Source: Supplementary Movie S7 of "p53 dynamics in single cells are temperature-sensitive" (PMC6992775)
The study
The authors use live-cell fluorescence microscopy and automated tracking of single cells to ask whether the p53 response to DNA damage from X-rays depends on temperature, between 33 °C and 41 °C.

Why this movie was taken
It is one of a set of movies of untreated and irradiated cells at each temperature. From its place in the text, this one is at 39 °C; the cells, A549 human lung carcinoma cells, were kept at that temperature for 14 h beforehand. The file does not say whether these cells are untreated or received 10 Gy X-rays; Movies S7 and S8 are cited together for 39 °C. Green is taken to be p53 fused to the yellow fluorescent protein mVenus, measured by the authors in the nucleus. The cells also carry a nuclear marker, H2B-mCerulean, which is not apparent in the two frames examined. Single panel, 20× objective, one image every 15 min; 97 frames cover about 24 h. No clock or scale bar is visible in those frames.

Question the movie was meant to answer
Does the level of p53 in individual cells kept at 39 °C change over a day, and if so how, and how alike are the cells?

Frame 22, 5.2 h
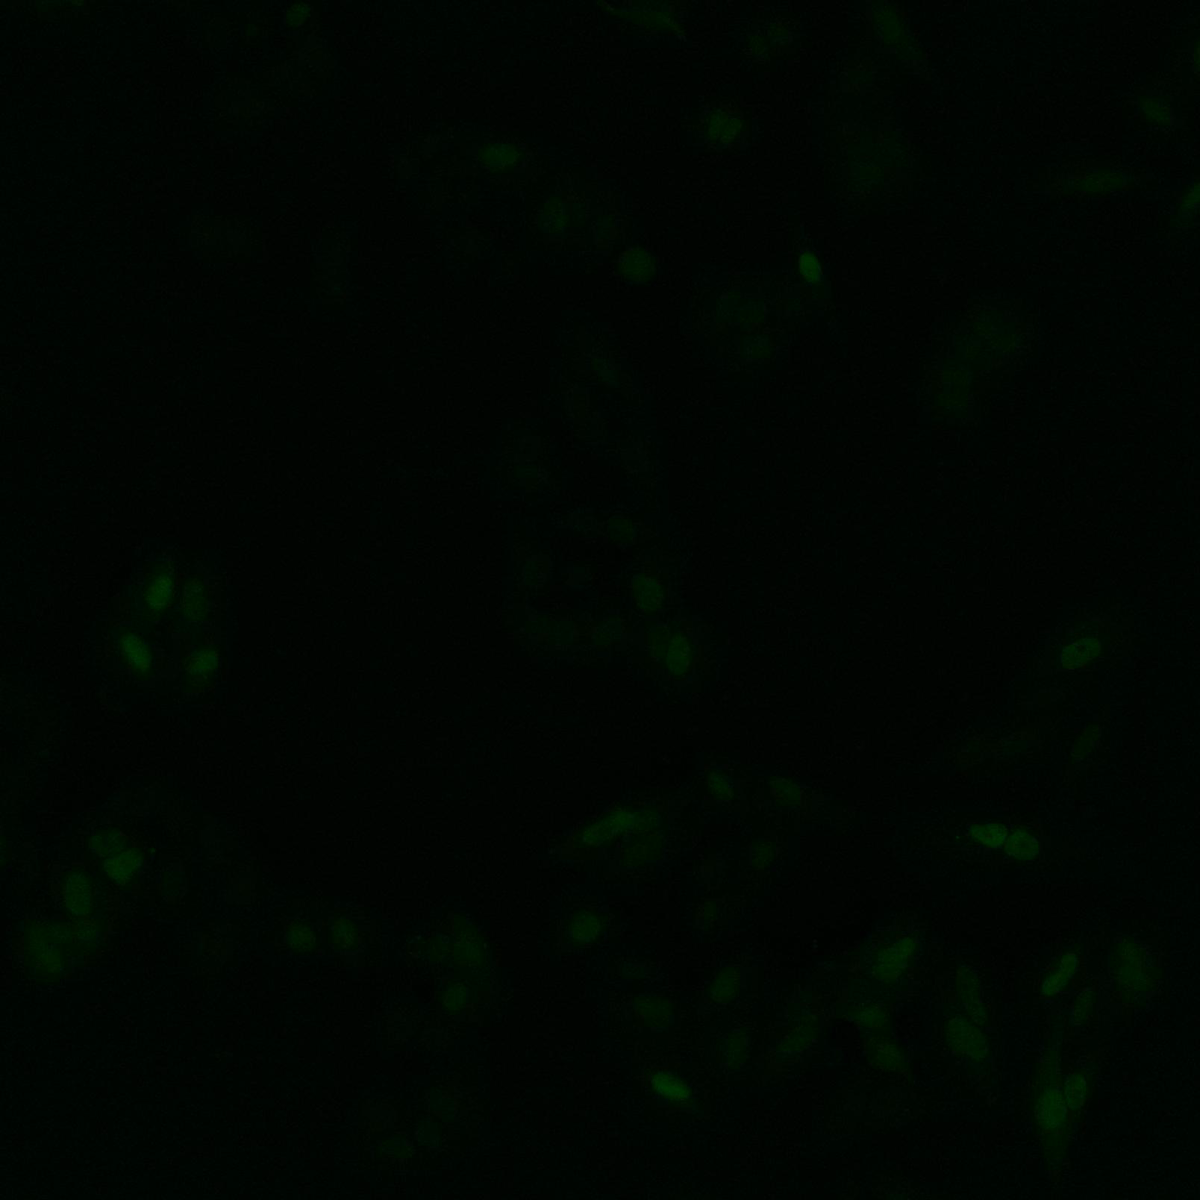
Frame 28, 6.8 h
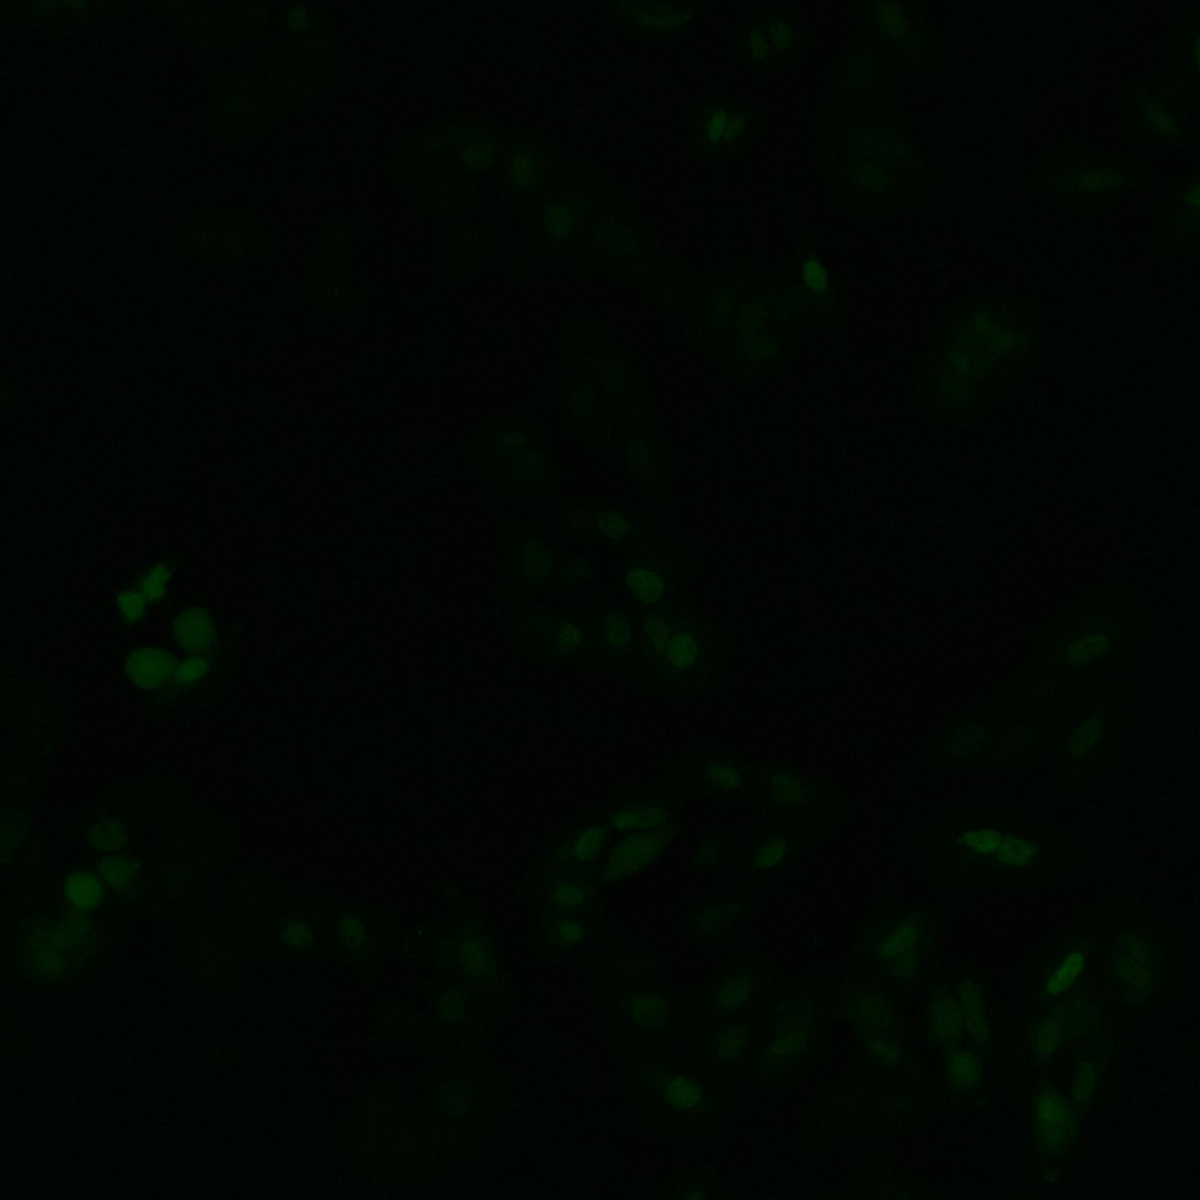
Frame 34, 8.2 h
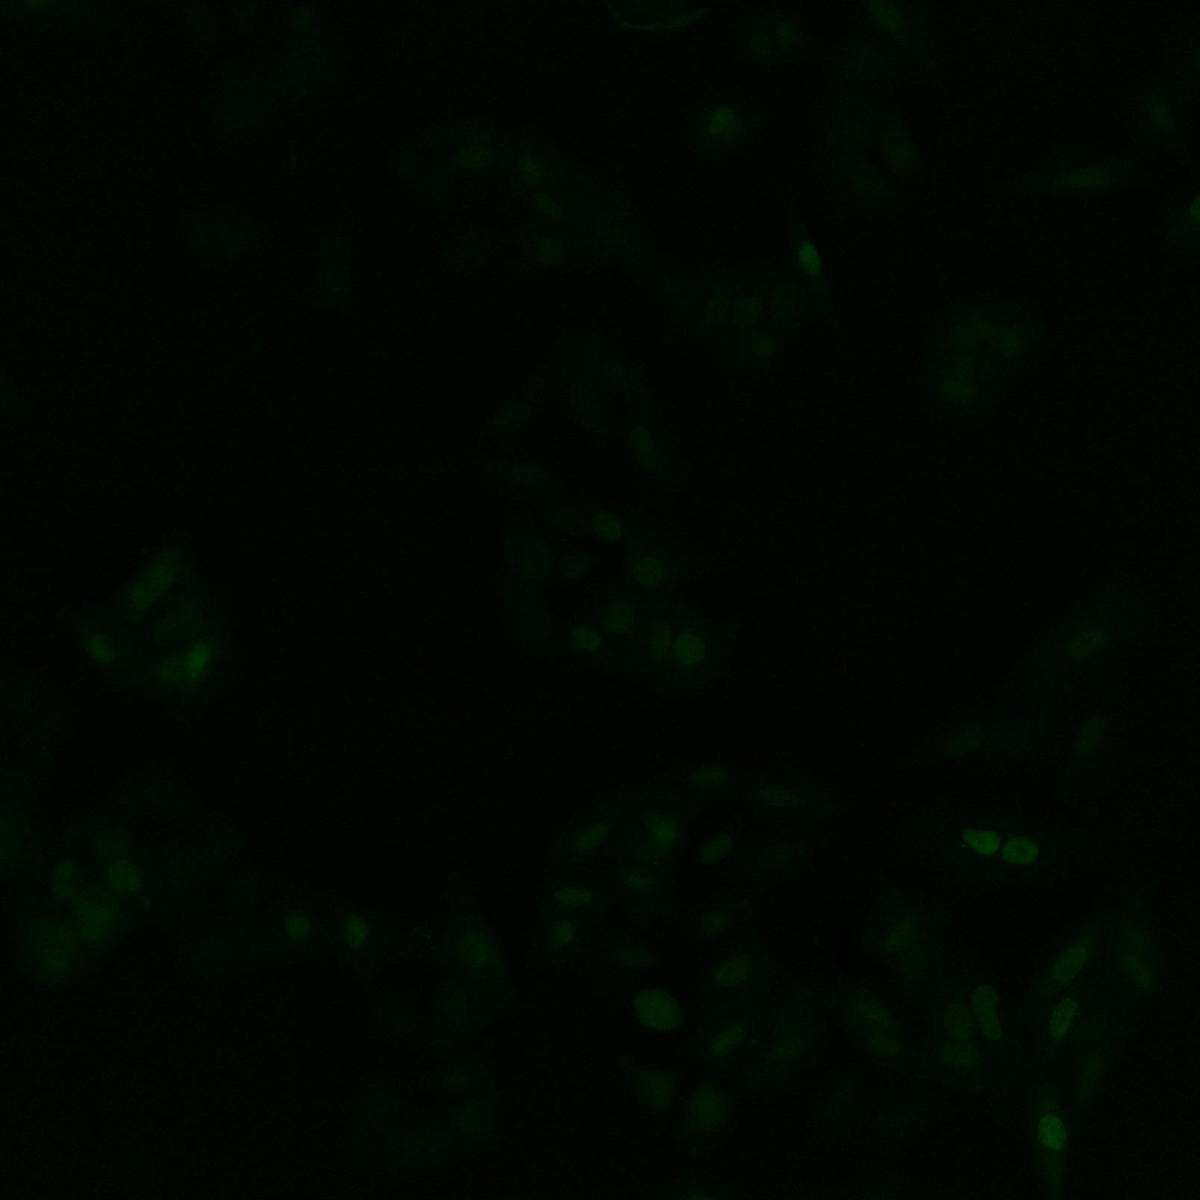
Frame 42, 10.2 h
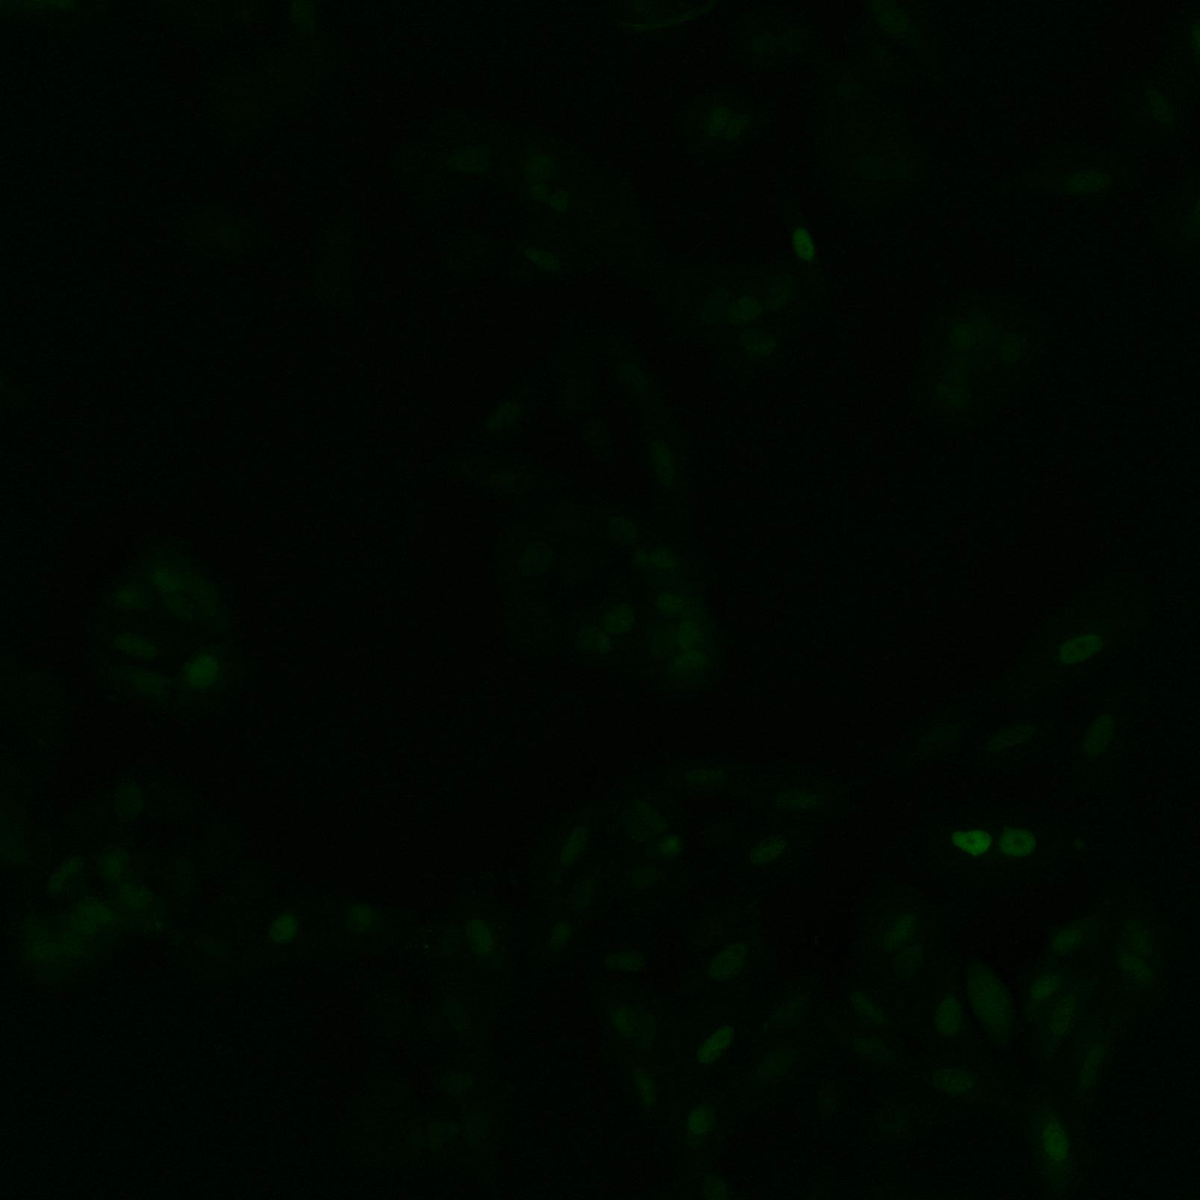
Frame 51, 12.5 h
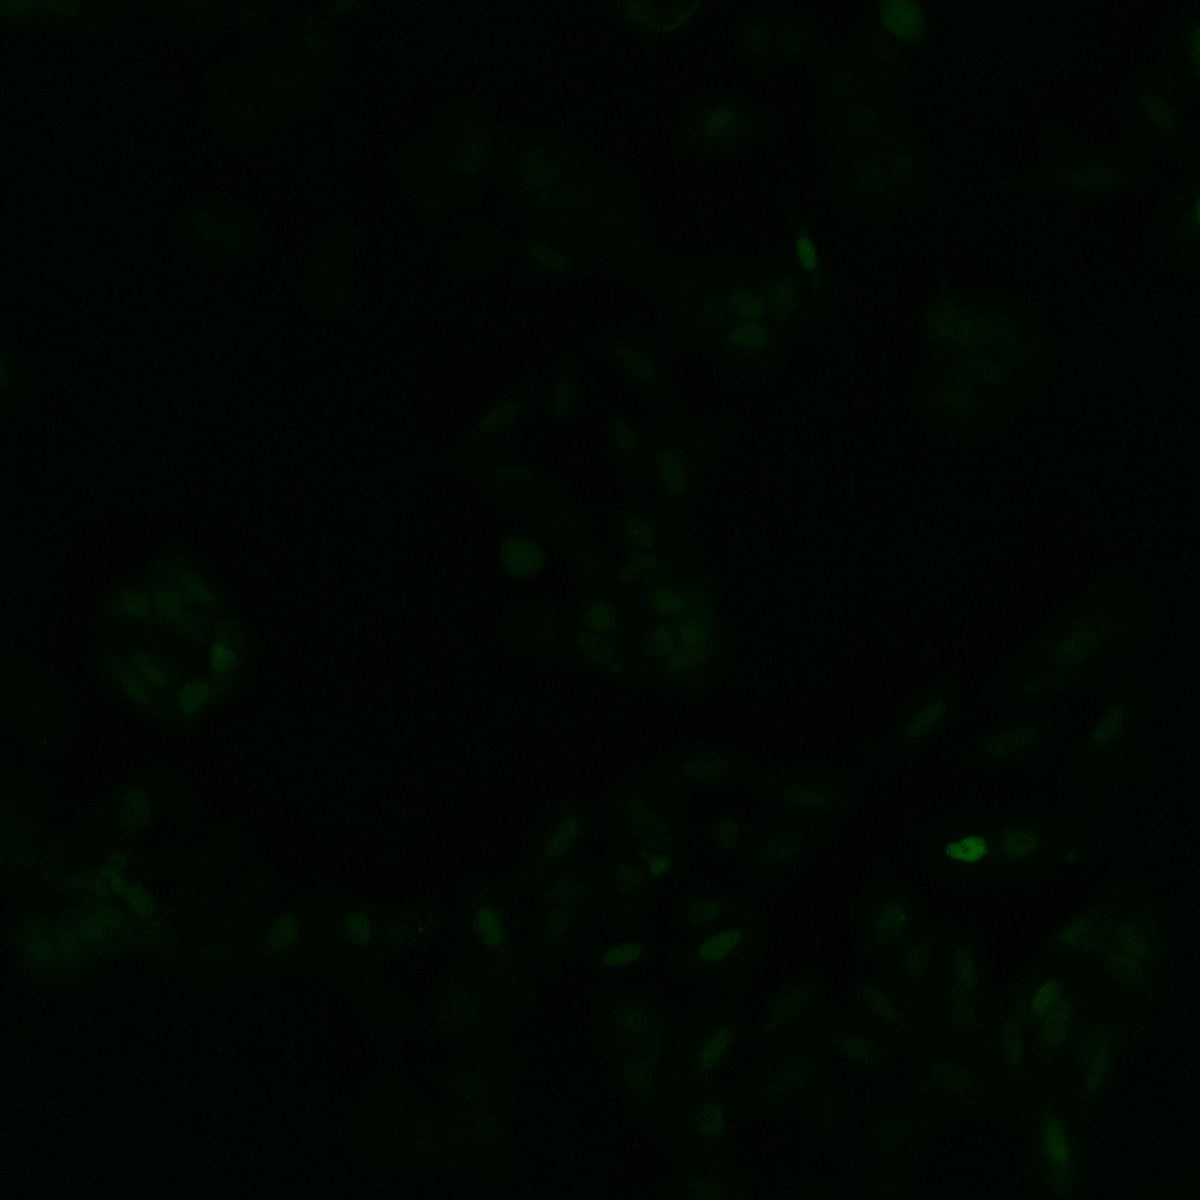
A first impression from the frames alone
Touching nuclei share a p53 rise, then diverge strongly while remaining side by side. Both brighten from about 3 h. One fades from about 11 h to near invisibility by 13.5 h, while the other stays bright to the end. The pair stays close and moves together all day, separating slightly around 10 to 13 h and touching again by 17 h. The notes favour two cells because of the divergence, but this constant companionship keeps a binucleate cell open. If one cytoplasm holds both, the difference would require control inside each nucleus, such as damage retained in one, unequal import, or a leaky nuclear envelope. If there are two cells, this is a strong switch between sustained and cleared p53.

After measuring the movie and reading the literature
Two side-by-side nuclei hold unequal p53
Two nuclei that stay side by side for a day first gain the tumour suppressor p53 together, then one loses most of it and partly recovers while the other stays high; this is one pair, and the movie cannot show whether the nuclei share one cell.

What cannot be tested comes first: the file has no membrane, transmitted-light or H2B image, so whether this is one cell or two, and why the nuclei differ, stays open. The count is one pair.

The divergence is real. Two nuclei, adjacent from the first frame, brighten together from about 3 h. The left reaches 66 display units at 12 h. The right reaches about 40 at 9 h and falls to 13 at 13.5 h, about 6 above its surround; the ratio goes from 1.35 to about 8. The right does not vanish: it keeps its outline and recovers to 26 at 22 h. Nor is the left steady: it dips to 54.5 at 14 h and peaks at 77. Focus, glare and saturation do not explain this.

I looked for a shared rhythm and found weak support. After 13.5 h slopes correlate at 0.83 (p = 0.009), but that window was picked after the fact and holds one pulse. Against it, the whole record gives 0.53 (p = 0.05), the best lag 0.74 (p = 0.08), and 0-11 h only 0.06. Two of three nearby distinct pairs in the movie are as well correlated, so synchrony does not mark this pair out.

One halo without a seam surrounds both nuclei, granules turn up on several sides, and a small body leaves the right nucleus and returns. These suit a binucleate cell. But the halo does not follow p53, and in S9 two of three touching pairs followed proved to be separate cells when one partner rounded up alone. I therefore lean slightly to two attached cells, about 50%, against 43% for one binucleate cell. S9 is at another temperature, so it is a caution, not a matched control.

Other movies show inequality but not the whole sequence (0 of 3 seen). One S8 pair differs severalfold; an S5 trio is unequal but in step, and an S5 pair is nearly equal. Of seven nearby pairs that differ more than twofold across four movies, five are not in step.

The source paper reports cell-to-cell heterogeneity in population plots and no paired nuclei in the text or figures opened. Nearest for one cell is uneven p21 across compartments of multinucleate RPE1 cells, n = 3 (PMC8035210). What is left as new is a single adjoining pair with p53 loss and recovery in one member. A membrane marker with H2B would settle it.

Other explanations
(a) One binucleate cell with nucleus-specific p53: about 43%. FOR: paired from frame 1, never over 55 px apart; halo about equal off both ends despite a 3-8 fold nuclear difference, no seam; bright granules appear beyond the left nucleus, between the two and under the right half; a small nucleus-like body of level 15-19 moves out from the right nucleus and back, as a micronucleus might. AGAINST: the halo stays 7-8 while left rises more than fourfold, so it is mostly autofluorescence or scatter and uninformative about p53 sharing; granules not proved to be the same ones; shared p53 should even out; S9 pairs turned out separate; whole-record synchrony is only borderline.
(b) Focus, glare, bleaching or nuclear loss: about 4%. AGAINST: left stays sharp, right keeps outline and recovers, glare too small. H2B test cannot be run.
(c) Leaky right envelope: about 3%. AGAINST: no matching halo rise, though dilution could hide it; the nucleus re-accumulates p53.

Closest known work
PMC8035210 (opened by keyword) is nearest if this is one cell: in multinucleate RPE1 cells made by CENP-E inhibition, p21 accumulates at variable rates and amounts across compartments of one cell (Fig 4c, n = 3 cells). Same: unequal build-up of a p53-pathway protein among nuclei. Differs: p21, not p53; other cell line; no loss and recovery in passages read.
PMC6992775 (source, opened) is nearest if these are two cells: heterogeneous, asynchronous p53 between cells. Left as new: only that it happens in a constantly adjoining pair.
PMC5394551 (opened by keyword): same A549 reporter line family; isolated basal pulses, strong cell-to-cell variability; sustained nuclear accumulation not observed. Differs: no paired nuclei in passages read; the left nucleus here stays high about 20 h.
PMC10673849, PMC9560164, PMC8360590: titles and abstracts only; p53/p21 heterogeneity, cell fusion and p53, and oscillators in shared cytoplasm (model).
Searches 13, 14, 29, 30, 31, 34 and 37 found no paper comparing p53 pulses between nuclei of one cell; they match titles and abstracts only.

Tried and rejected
Threshold segmentation lost the touching or dim nucleus, replaced by a two-ellipse fit. Whole-movie tracking gave 2 to 4 long tracks here, so half-movie tracks were the null; a valley test was added to drop double detections. A low speck threshold returned noise, raised; small-body positions from frame 90 are background and unused. Shared rhythm as headline: withdrawn, since scrambled-curve tests give p = 0.05 and 0.08, 0-11 h shows r = 0.06, and 2 of 3 nearby pairs are as well correlated. Constant companionship as proof of one cell: rejected by S9. 'Sustained versus cleared' switch: rejected, both nuclei fluctuate. Focus, glare and saturation: rejected.

